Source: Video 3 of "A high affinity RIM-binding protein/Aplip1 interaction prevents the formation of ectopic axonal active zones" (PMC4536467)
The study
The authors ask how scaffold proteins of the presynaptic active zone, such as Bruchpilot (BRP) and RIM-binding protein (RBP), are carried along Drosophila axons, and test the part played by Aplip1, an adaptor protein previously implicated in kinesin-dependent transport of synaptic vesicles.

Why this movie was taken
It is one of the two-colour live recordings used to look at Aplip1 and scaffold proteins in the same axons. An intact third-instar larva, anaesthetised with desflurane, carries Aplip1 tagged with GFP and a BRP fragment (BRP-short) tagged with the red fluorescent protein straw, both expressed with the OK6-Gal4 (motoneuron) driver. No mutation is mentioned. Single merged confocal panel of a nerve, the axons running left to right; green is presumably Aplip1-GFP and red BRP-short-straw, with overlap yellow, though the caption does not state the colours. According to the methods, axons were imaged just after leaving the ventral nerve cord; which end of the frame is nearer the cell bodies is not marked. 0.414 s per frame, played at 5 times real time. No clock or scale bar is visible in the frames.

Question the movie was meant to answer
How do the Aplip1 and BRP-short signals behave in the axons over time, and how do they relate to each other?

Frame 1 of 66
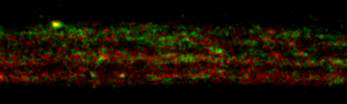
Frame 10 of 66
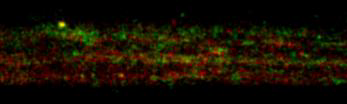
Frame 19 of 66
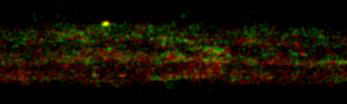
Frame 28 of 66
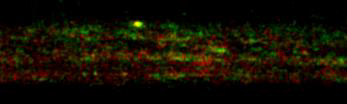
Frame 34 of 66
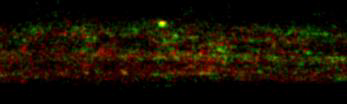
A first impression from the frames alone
The fast opposite-moving BRP-short spot reaches the shared packet just when that packet slips back. Seen: a BRP-short spot moves along the same margin toward the shared packet, in frames 4 and 6 and probably already in frame 1, at a nearly constant step of about 8% of the field per frame. Extrapolating that step puts it at the shared packet around frames 8 to 9. In frame 8 the packet looks somewhat richer in BRP-short, by frame 10 it has slipped back, and I see no spot emerging beyond it in frames 8, 10 or 12. The notes treat the spot and the slip as unrelated. Inference: the two cargoes may have met in one axon, with brief contact, competition for the track or transient attachment producing the only clear reversal of the shared packet. Chance crossing in neighbouring axons, followed by loss of focus, would look the same.

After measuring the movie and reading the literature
A passing spot and a pausing packet
A fast red cargo runs toward a slower two-colour cargo in a fly nerve and appears to overlap it for one frame just before its largest backward step, but in this single event the slower cargo had already stalled and slipped once while the two were still about 6 micrometres apart, so a collision is not shown.

The question is whether a BRP-short carrier running head-on into an Aplip1/BRP-short packet pushes it back. The test this needs, many encounters scored for reversals in single axons, cannot be run: there is one clear encounter here and none in the two other films. Cause is therefore untested.

The carrier is real. It crosses half the field in frames 1-6 at 28.1 pixels per frame, with a dim remnant in frame 7. Of 60 possible meeting times, frame 8 has the strongest approach signal. Its line matches the packet's own within two pixels, but a whole nerve does not reveal whether they share an axon.

In frame 8 the packet is redder than its neighbouring frames by about the spot's own signal, the largest such excess of 62 frames. I first underrated this; the two very probably overlap optically. The packet then takes its largest backward step, 2.6 pixels. Beyond the packet no bright spot appears, although artificial spots at 70% brightness or more were recovered in every trial; a spot as dim as in frame 7 could often be missed. These results favour some event at the packet.

Against a collision as the cause, the packet had stopped by frame 5 and slipped 2.2 pixels in frames 5-6, with the spot still about 68 pixels, or 6 micrometres, away. Of three backward steps of two pixels or more, one follows arrival; the one at 25-26 has no approaching spot. The post-hoc chance test, 0.015-0.046 over the whole film, weakens once the packet is known to be paused: 3 of 11 such windows contain a step as large, 1 of 11 a sum as negative. Red returns to usual in frame 9, against lasting capture. Drift is excluded.

Other encounters do not settle it. A weak approach at frame 37 coincides with a pause and a tiny back step, in favour of contact. A two-frame candidate near frame 14 is close to background. The Video 1 packet slips during pauses with no visible partner; Video 2 is noisy.

The source paper reports bidirectional flux and shows this packet in three stills, without the spot or slip. Reversal on head-on collision is described in cells, and pausing and reversal without encounters in worm axons and with purified motors.

I conclude that a real head-on approach, probably with one frame of overlap, coincided with a pause already begun. Chance crossing is most likely, about 68%; a contribution from contact is about 20%.

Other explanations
(a) Brief contact or track competition in one axon adding to a pause already under way (about 20%). For: same line within 0-2 px, spot-sized red excess in frame 8, -2.6 px step next, no bright spot beyond. Against: stall began about 6 um earlier; n = 1; not significant given a pause. (b) Encounter causing the whole reversal (about 3%): contradicted by the 5->6 step. (c) Lasting attachment of the spot (about 3%): non-emergence would fit, but packet red falls to 3328 in frame 9 and 2734 in frame 12. (d) Slip is drift, focus or localisation error (about 5%): drift <=0.3 px, per-channel error about 0.39 px, both colours agree. (e) Fixed roadblock or microtubule end, a form of the ordinary-pause reading: packet dwells at 61-66 px and a later red spot at 67-73 px, but dwell profiles do not correlate (r = -0.05). A two-frame candidate (frames 9-10, x 199 -> 174) would arrive near frame 14, when the packet accelerates forward; its approach score is 19.8, near background, so it counts for neither side.

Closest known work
PMC10645962 (opened), nearest: label-free tracking in cells shows a dimeric cargo changing direction after a head-on collision with an oppositely moving cargo on the same path. Same: the proposed event. Differs: no axon or active-zone cargo, and contact resolved from data taken at 50 Hz. Left as new, if real: the cargo and the intact axon only. PMC7873188 (opened): synaptic vesicle precursors in C. elegans axons pause and sometimes reverse at microtubule ends. Same: pause and reversal of presynaptic cargo. Differs: no encounter, other organism. PMC10662051 (opened): vesicles with purified dynein and kinesin-3 pause and reverse without regulators. Differs: in vitro, no encounter. PMC4536467 (source, opened): bidirectional BRP flux, no encounters.

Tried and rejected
Sample drift as cause of the slip: <=0.3 px in frames 1-14. Different lateral path: raw y looked oblique, but after correcting later upward drift (about 5 px) the spot follows the packet's line. My first reading that the frame-8 red excess is undistinctive (3rd of 52 after median detrending) was revised: against local neighbours it is 1st of 62. My first reading that non-emergence is uninformative was also revised by spot injection. My first statement that the pause at 34-37 has no opposing spot was withdrawn: a weak approach scores 29.9 at frame 37. Video 2 tracking first locked onto the white arrowhead and was discarded; the re-track is noisy. Video 1 track used only to frame 84. Shared pause sites: no correlation.

